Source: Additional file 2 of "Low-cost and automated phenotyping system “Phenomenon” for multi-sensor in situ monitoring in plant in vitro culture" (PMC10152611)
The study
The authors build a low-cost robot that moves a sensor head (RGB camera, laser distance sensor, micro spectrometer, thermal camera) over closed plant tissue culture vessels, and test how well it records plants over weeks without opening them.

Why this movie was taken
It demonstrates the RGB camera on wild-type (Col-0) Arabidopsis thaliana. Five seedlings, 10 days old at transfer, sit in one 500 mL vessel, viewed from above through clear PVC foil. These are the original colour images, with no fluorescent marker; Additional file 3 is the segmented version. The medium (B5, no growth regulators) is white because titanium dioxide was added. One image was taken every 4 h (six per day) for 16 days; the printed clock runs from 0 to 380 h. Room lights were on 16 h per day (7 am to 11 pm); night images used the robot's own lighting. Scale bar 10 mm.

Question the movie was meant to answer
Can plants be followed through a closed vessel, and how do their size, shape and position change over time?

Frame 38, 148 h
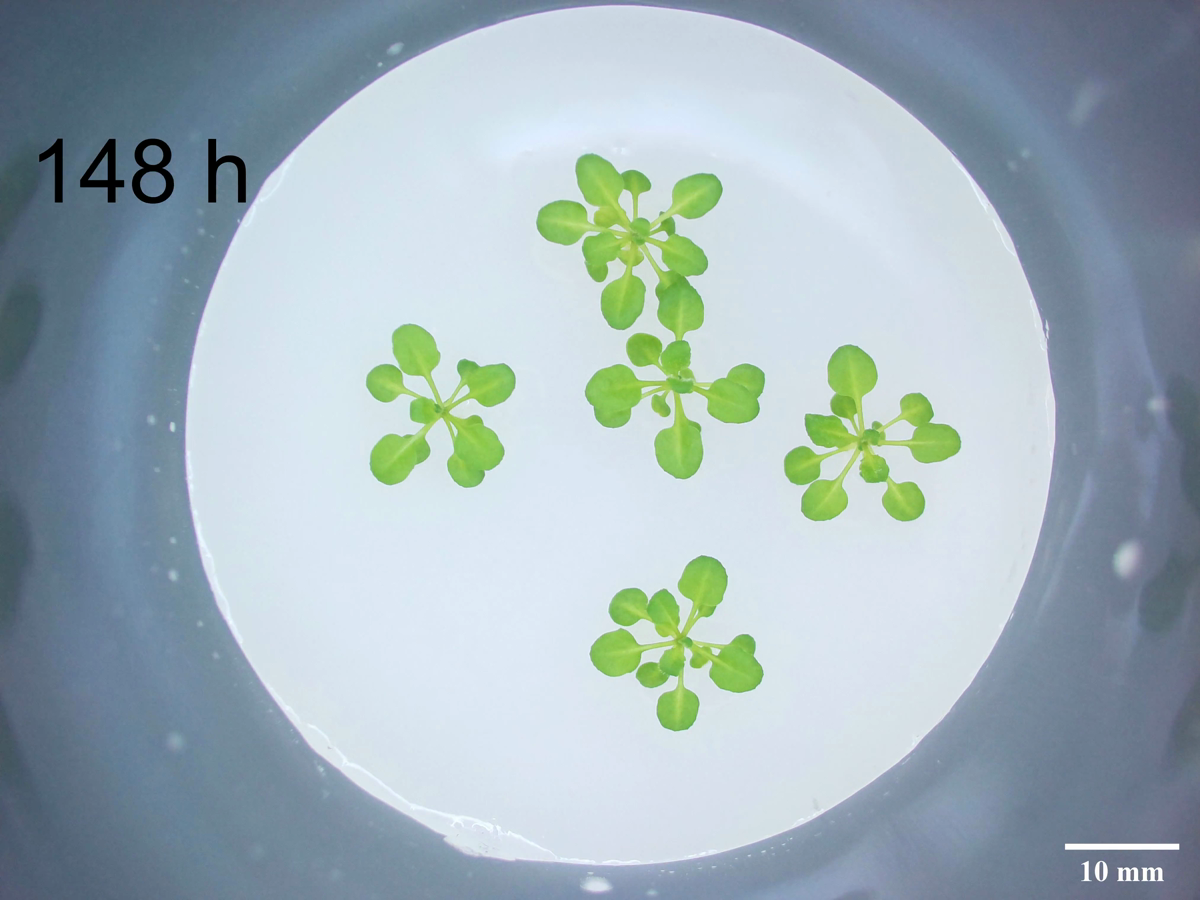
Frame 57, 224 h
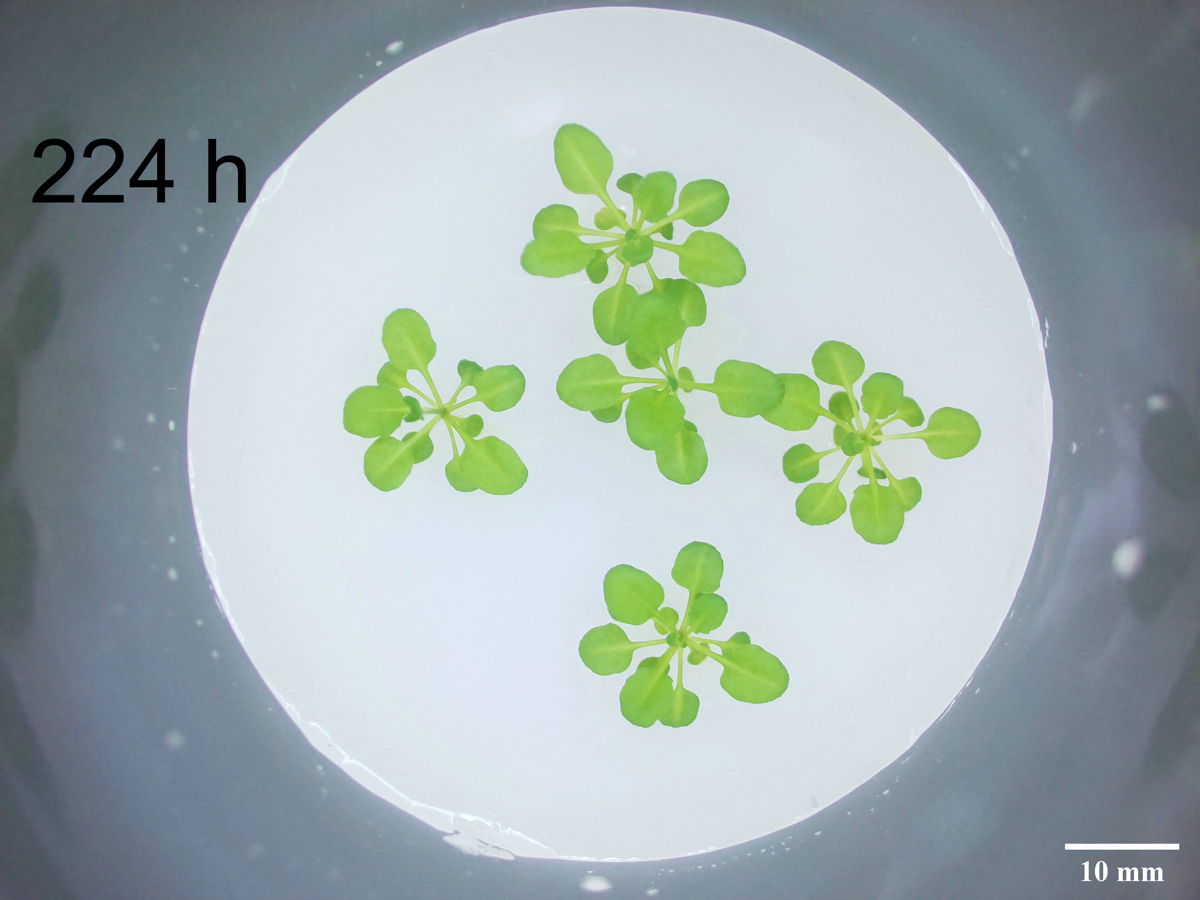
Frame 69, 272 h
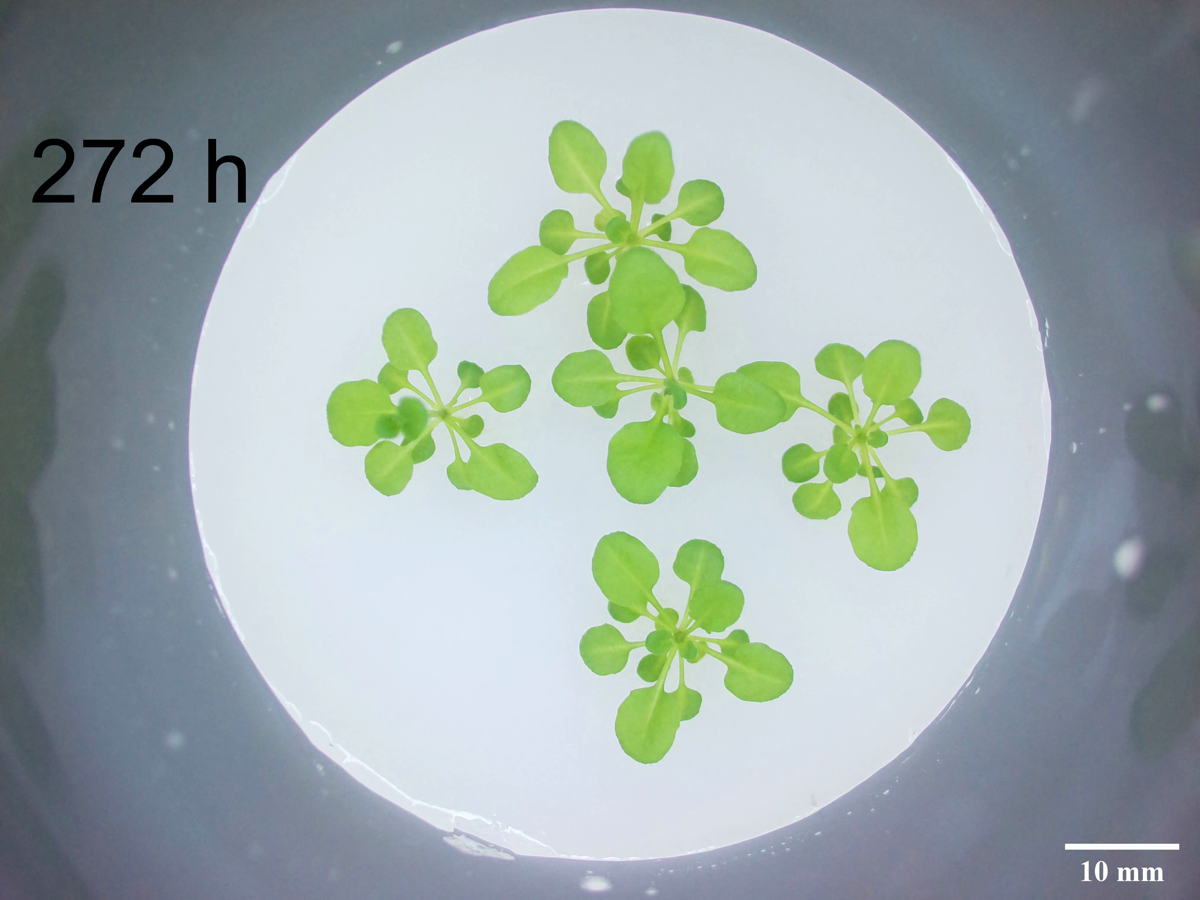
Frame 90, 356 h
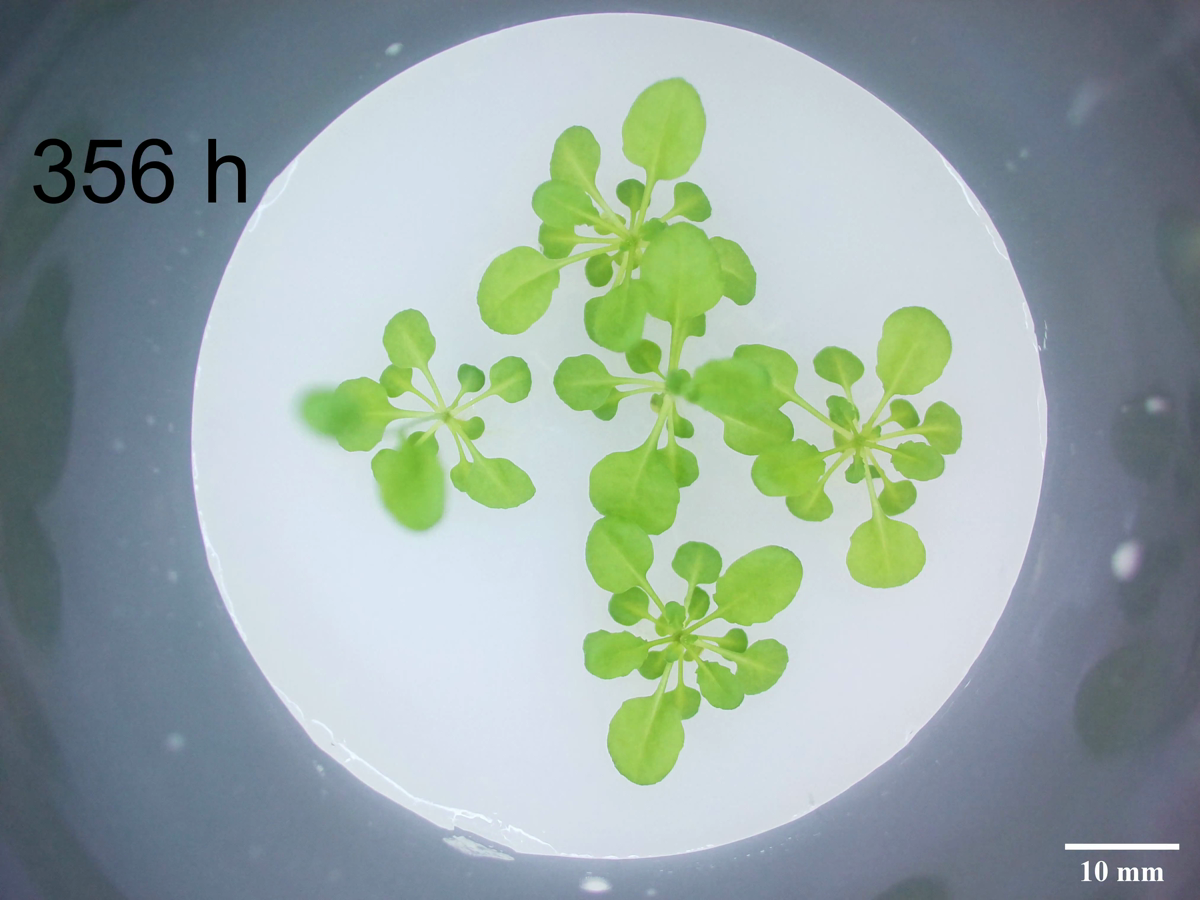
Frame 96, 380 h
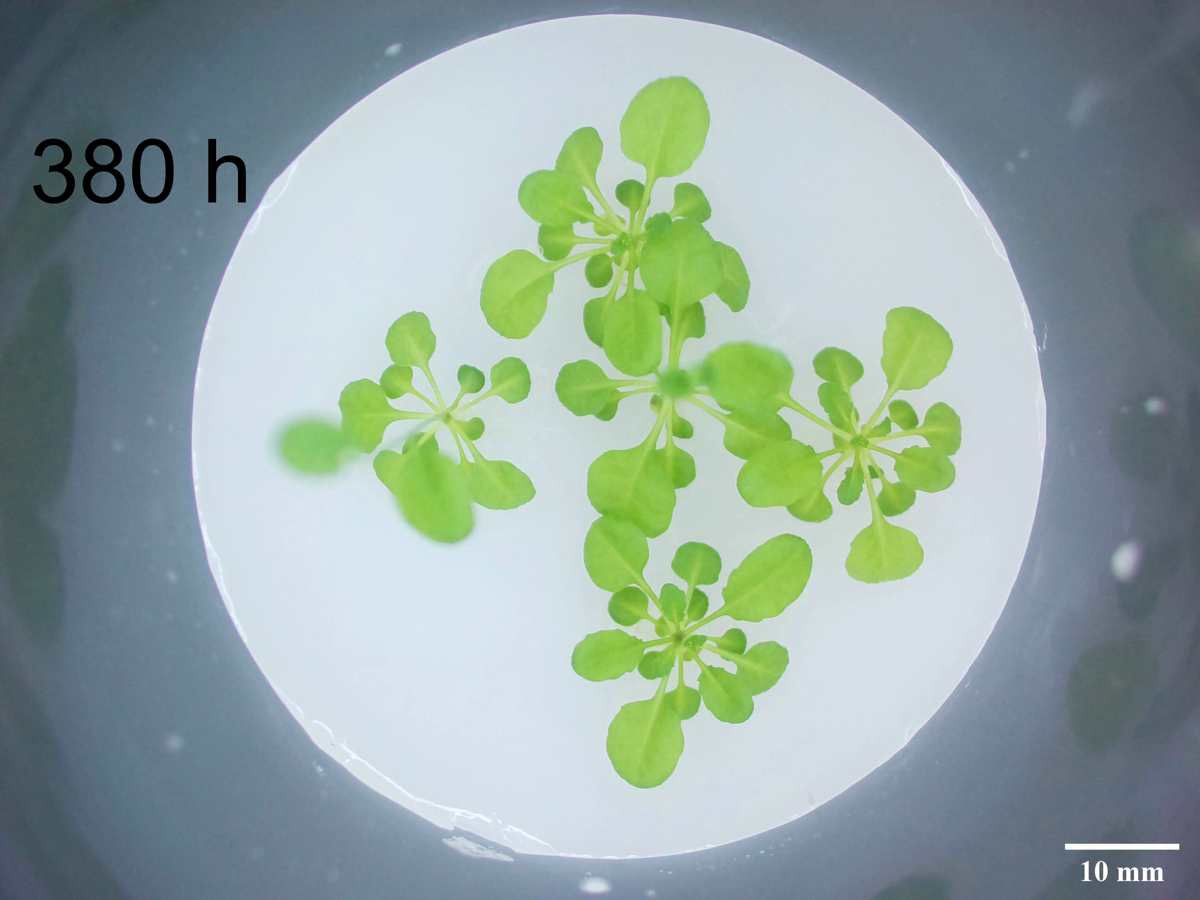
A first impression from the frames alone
Two separate flowering stems lean toward the same side of the vessel on the same night. Seen: the central plant's cluster moves toward the lowest plant in the first night image of four successive nights (300, 324, 348, 372 h) and returns after lights-on. In the 324 h image the left plant's raised organs also sit lower in the vessel than at 312 h, and they are back up by 336 h. At 364 to 368 h the central cluster is already about 2 mm out while the room lights are still on. Established: stems circumnutate, and nutation can vary over 24 h. Inference: free nutation in two plants need not share direction and phase. A shared direction suggests a fixed cue, such as a room-light gradient by day with relaxation after it, with clock timing because the swing starts before dark. The left plant's match rests on few images, so this is a lead.

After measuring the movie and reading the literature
Two flowering shoots swing together near lights-off
In one sealed vessel, the young flowering shoots of two Arabidopsis plants were displaced a few millimetres toward the same side around lights-off on successive days, and usually began to swing back while it was still dark.

What would settle cause and direction is absent: no rotated vessel, constant light, frequent sampling or second vessel. What follows concerns two bolting plants of five in one vessel.

Seen from above, each raised bud cluster shifts relative to its rosette. Between the 19 h and 23 h images the left cluster moves toward the lowest plant on 5 of 5 evenings: 29, 21, 26, 41 and 7 px by seed-free tracking, in line with seeded tracking. The 23 h image is the extreme of its day on 4 of 5. The central buds move the same way on both evenings with a measurable 19 h position, by 31 and 33 px. Both plants peak together on 2 of 3 evenings with both bud clusters visible; on the last, the left peaks at 3 h. At 300 h the central swing is seen only in a raised leaf of that shoot. Vessel and medium marks move about 1 px or less, so the plants moved. The two tracks correlate at 0.67 at zero lag, over only 15 frames.

Timing needs correcting. The dark images are at about 23 h and 3 h. The displacement is present at, or within about an hour after, lights-off. By 3 h, in the dark, the left cluster is a quarter to a half of the way back on 4 of 5 nights and the central on 3 of 3. The return thus usually begins before lights-on. Daytime drift is inconsistent: between 11 and 19 h the left moved -4, +11, +2, -10 and +16 px, the central -2 and +20. The drift under light at 364-368 h is real but not a rule.

I infer a daily bending rhythm tied to the light and temperature cycle. Whether clock, lights-off, cooling or relaxation after phototropism drives it is open. The left stem's opposite jump at 344 h and late last peak show faster nutation mixed in. A shared phase needs only a shared cycle. The shared direction rests on two plants and could be chance; the medium is too bright to show a light gradient, and the night UV step follows the RGB image.

The paper plots diurnal projected area and describes no stem movement in the passages searched. The nearest paper opened, on Arabidopsis inflorescence circumnutation, reports daily modulation under the same photoperiod; dark-phase return is known in sunflower and potato. What remains is a small, clear instance of a known kind of movement, with a common phase in two neighbours.

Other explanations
The drivers 1-3 are alternatives within the best explanation; 4-6 compete with it.
1. Clock-timed bending: about 35%. For: the return starts in the dark. Against: no constant-light test; no consistent daytime build-up.
2. Rapid reaction to lights-off or cooling, then recovery: about 20%. For: the large step lies between the 19 h and 23 h frames, and 23 h is already dark. Against: the central plant was already out at 364-368 h, under light (1 of 2 days).
3. Daytime phototropism with gravity-driven straightening in darkness: about 20%. For: potato plantlets do this (PMC4909813). Against: 11-19 h drift is mixed; no light gradient measurable.
4. Faster circumnutation aliased by 4 h sampling as sole cause: about 15%. For: the opposite jump at 344 h, the late peak on the last night. Against: repeated phase in two plants (within-day shuffle p = 0.002 in the left). As an added component, likely.
5. Robot light: about 5%. The night spectra with UV are taken after the RGB image (Fig. 3), so they cannot cause that night's 23 h displacement, but could affect the 3 h return.
6. Camera shift or parallax: below 2%.
Separately, shared direction by chance: about 40%, n = 2.

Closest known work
Nearest opened: PMC7151594 (passages), Arabidopsis inflorescence circumnutation under 16:8 and 8:16, daily modulation, ground amplitude 5-24 mm. Same: organ, species, photoperiod, daily rhythm. Left as new: overhead day-and-night positions of two neighbours with a common phase, and usually a start of return in mid-dark. It cites Niinuma et al. 2005 on circadian circumnutation in these stems, not read here, which may cover much of this.
PMC10617704 (passages): sunflower stems reorient in darkness before dawn; differs in species and moving light.
PMC4909813 (passages): in vitro potato plantlets under 16:8, daily tropism rhythms, straightening begins after 20 min of darkness; differs in imposed side light and species.
Abstract openings only: PMC4770040 (birch branches overnight), PMC9969667 (tracking Arabidopsis circumnutation).

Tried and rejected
Camera shift. Light direction from medium brightness: near saturation, uninformative. One-way canopy tilt: the top plant's inner leaf retracts the other way on two of three evenings, but not the third. Tobacco as control: no comparable stems. My first draft said the tip is displaced through afternoon and evening and returns a third to a half by 3 h; the 11-19 h steps are mixed and the return is a quarter to a half, so both were narrowed. A check gave no output and was replaced by checks. Seeded tracking could carry bias, so it was repeated seed-free: agrees for the left plant throughout and the central from frame 85, fails for the central before. Central frame 82 and its leaf-overlap are read from the seed; x values of the left cluster are unreliable.

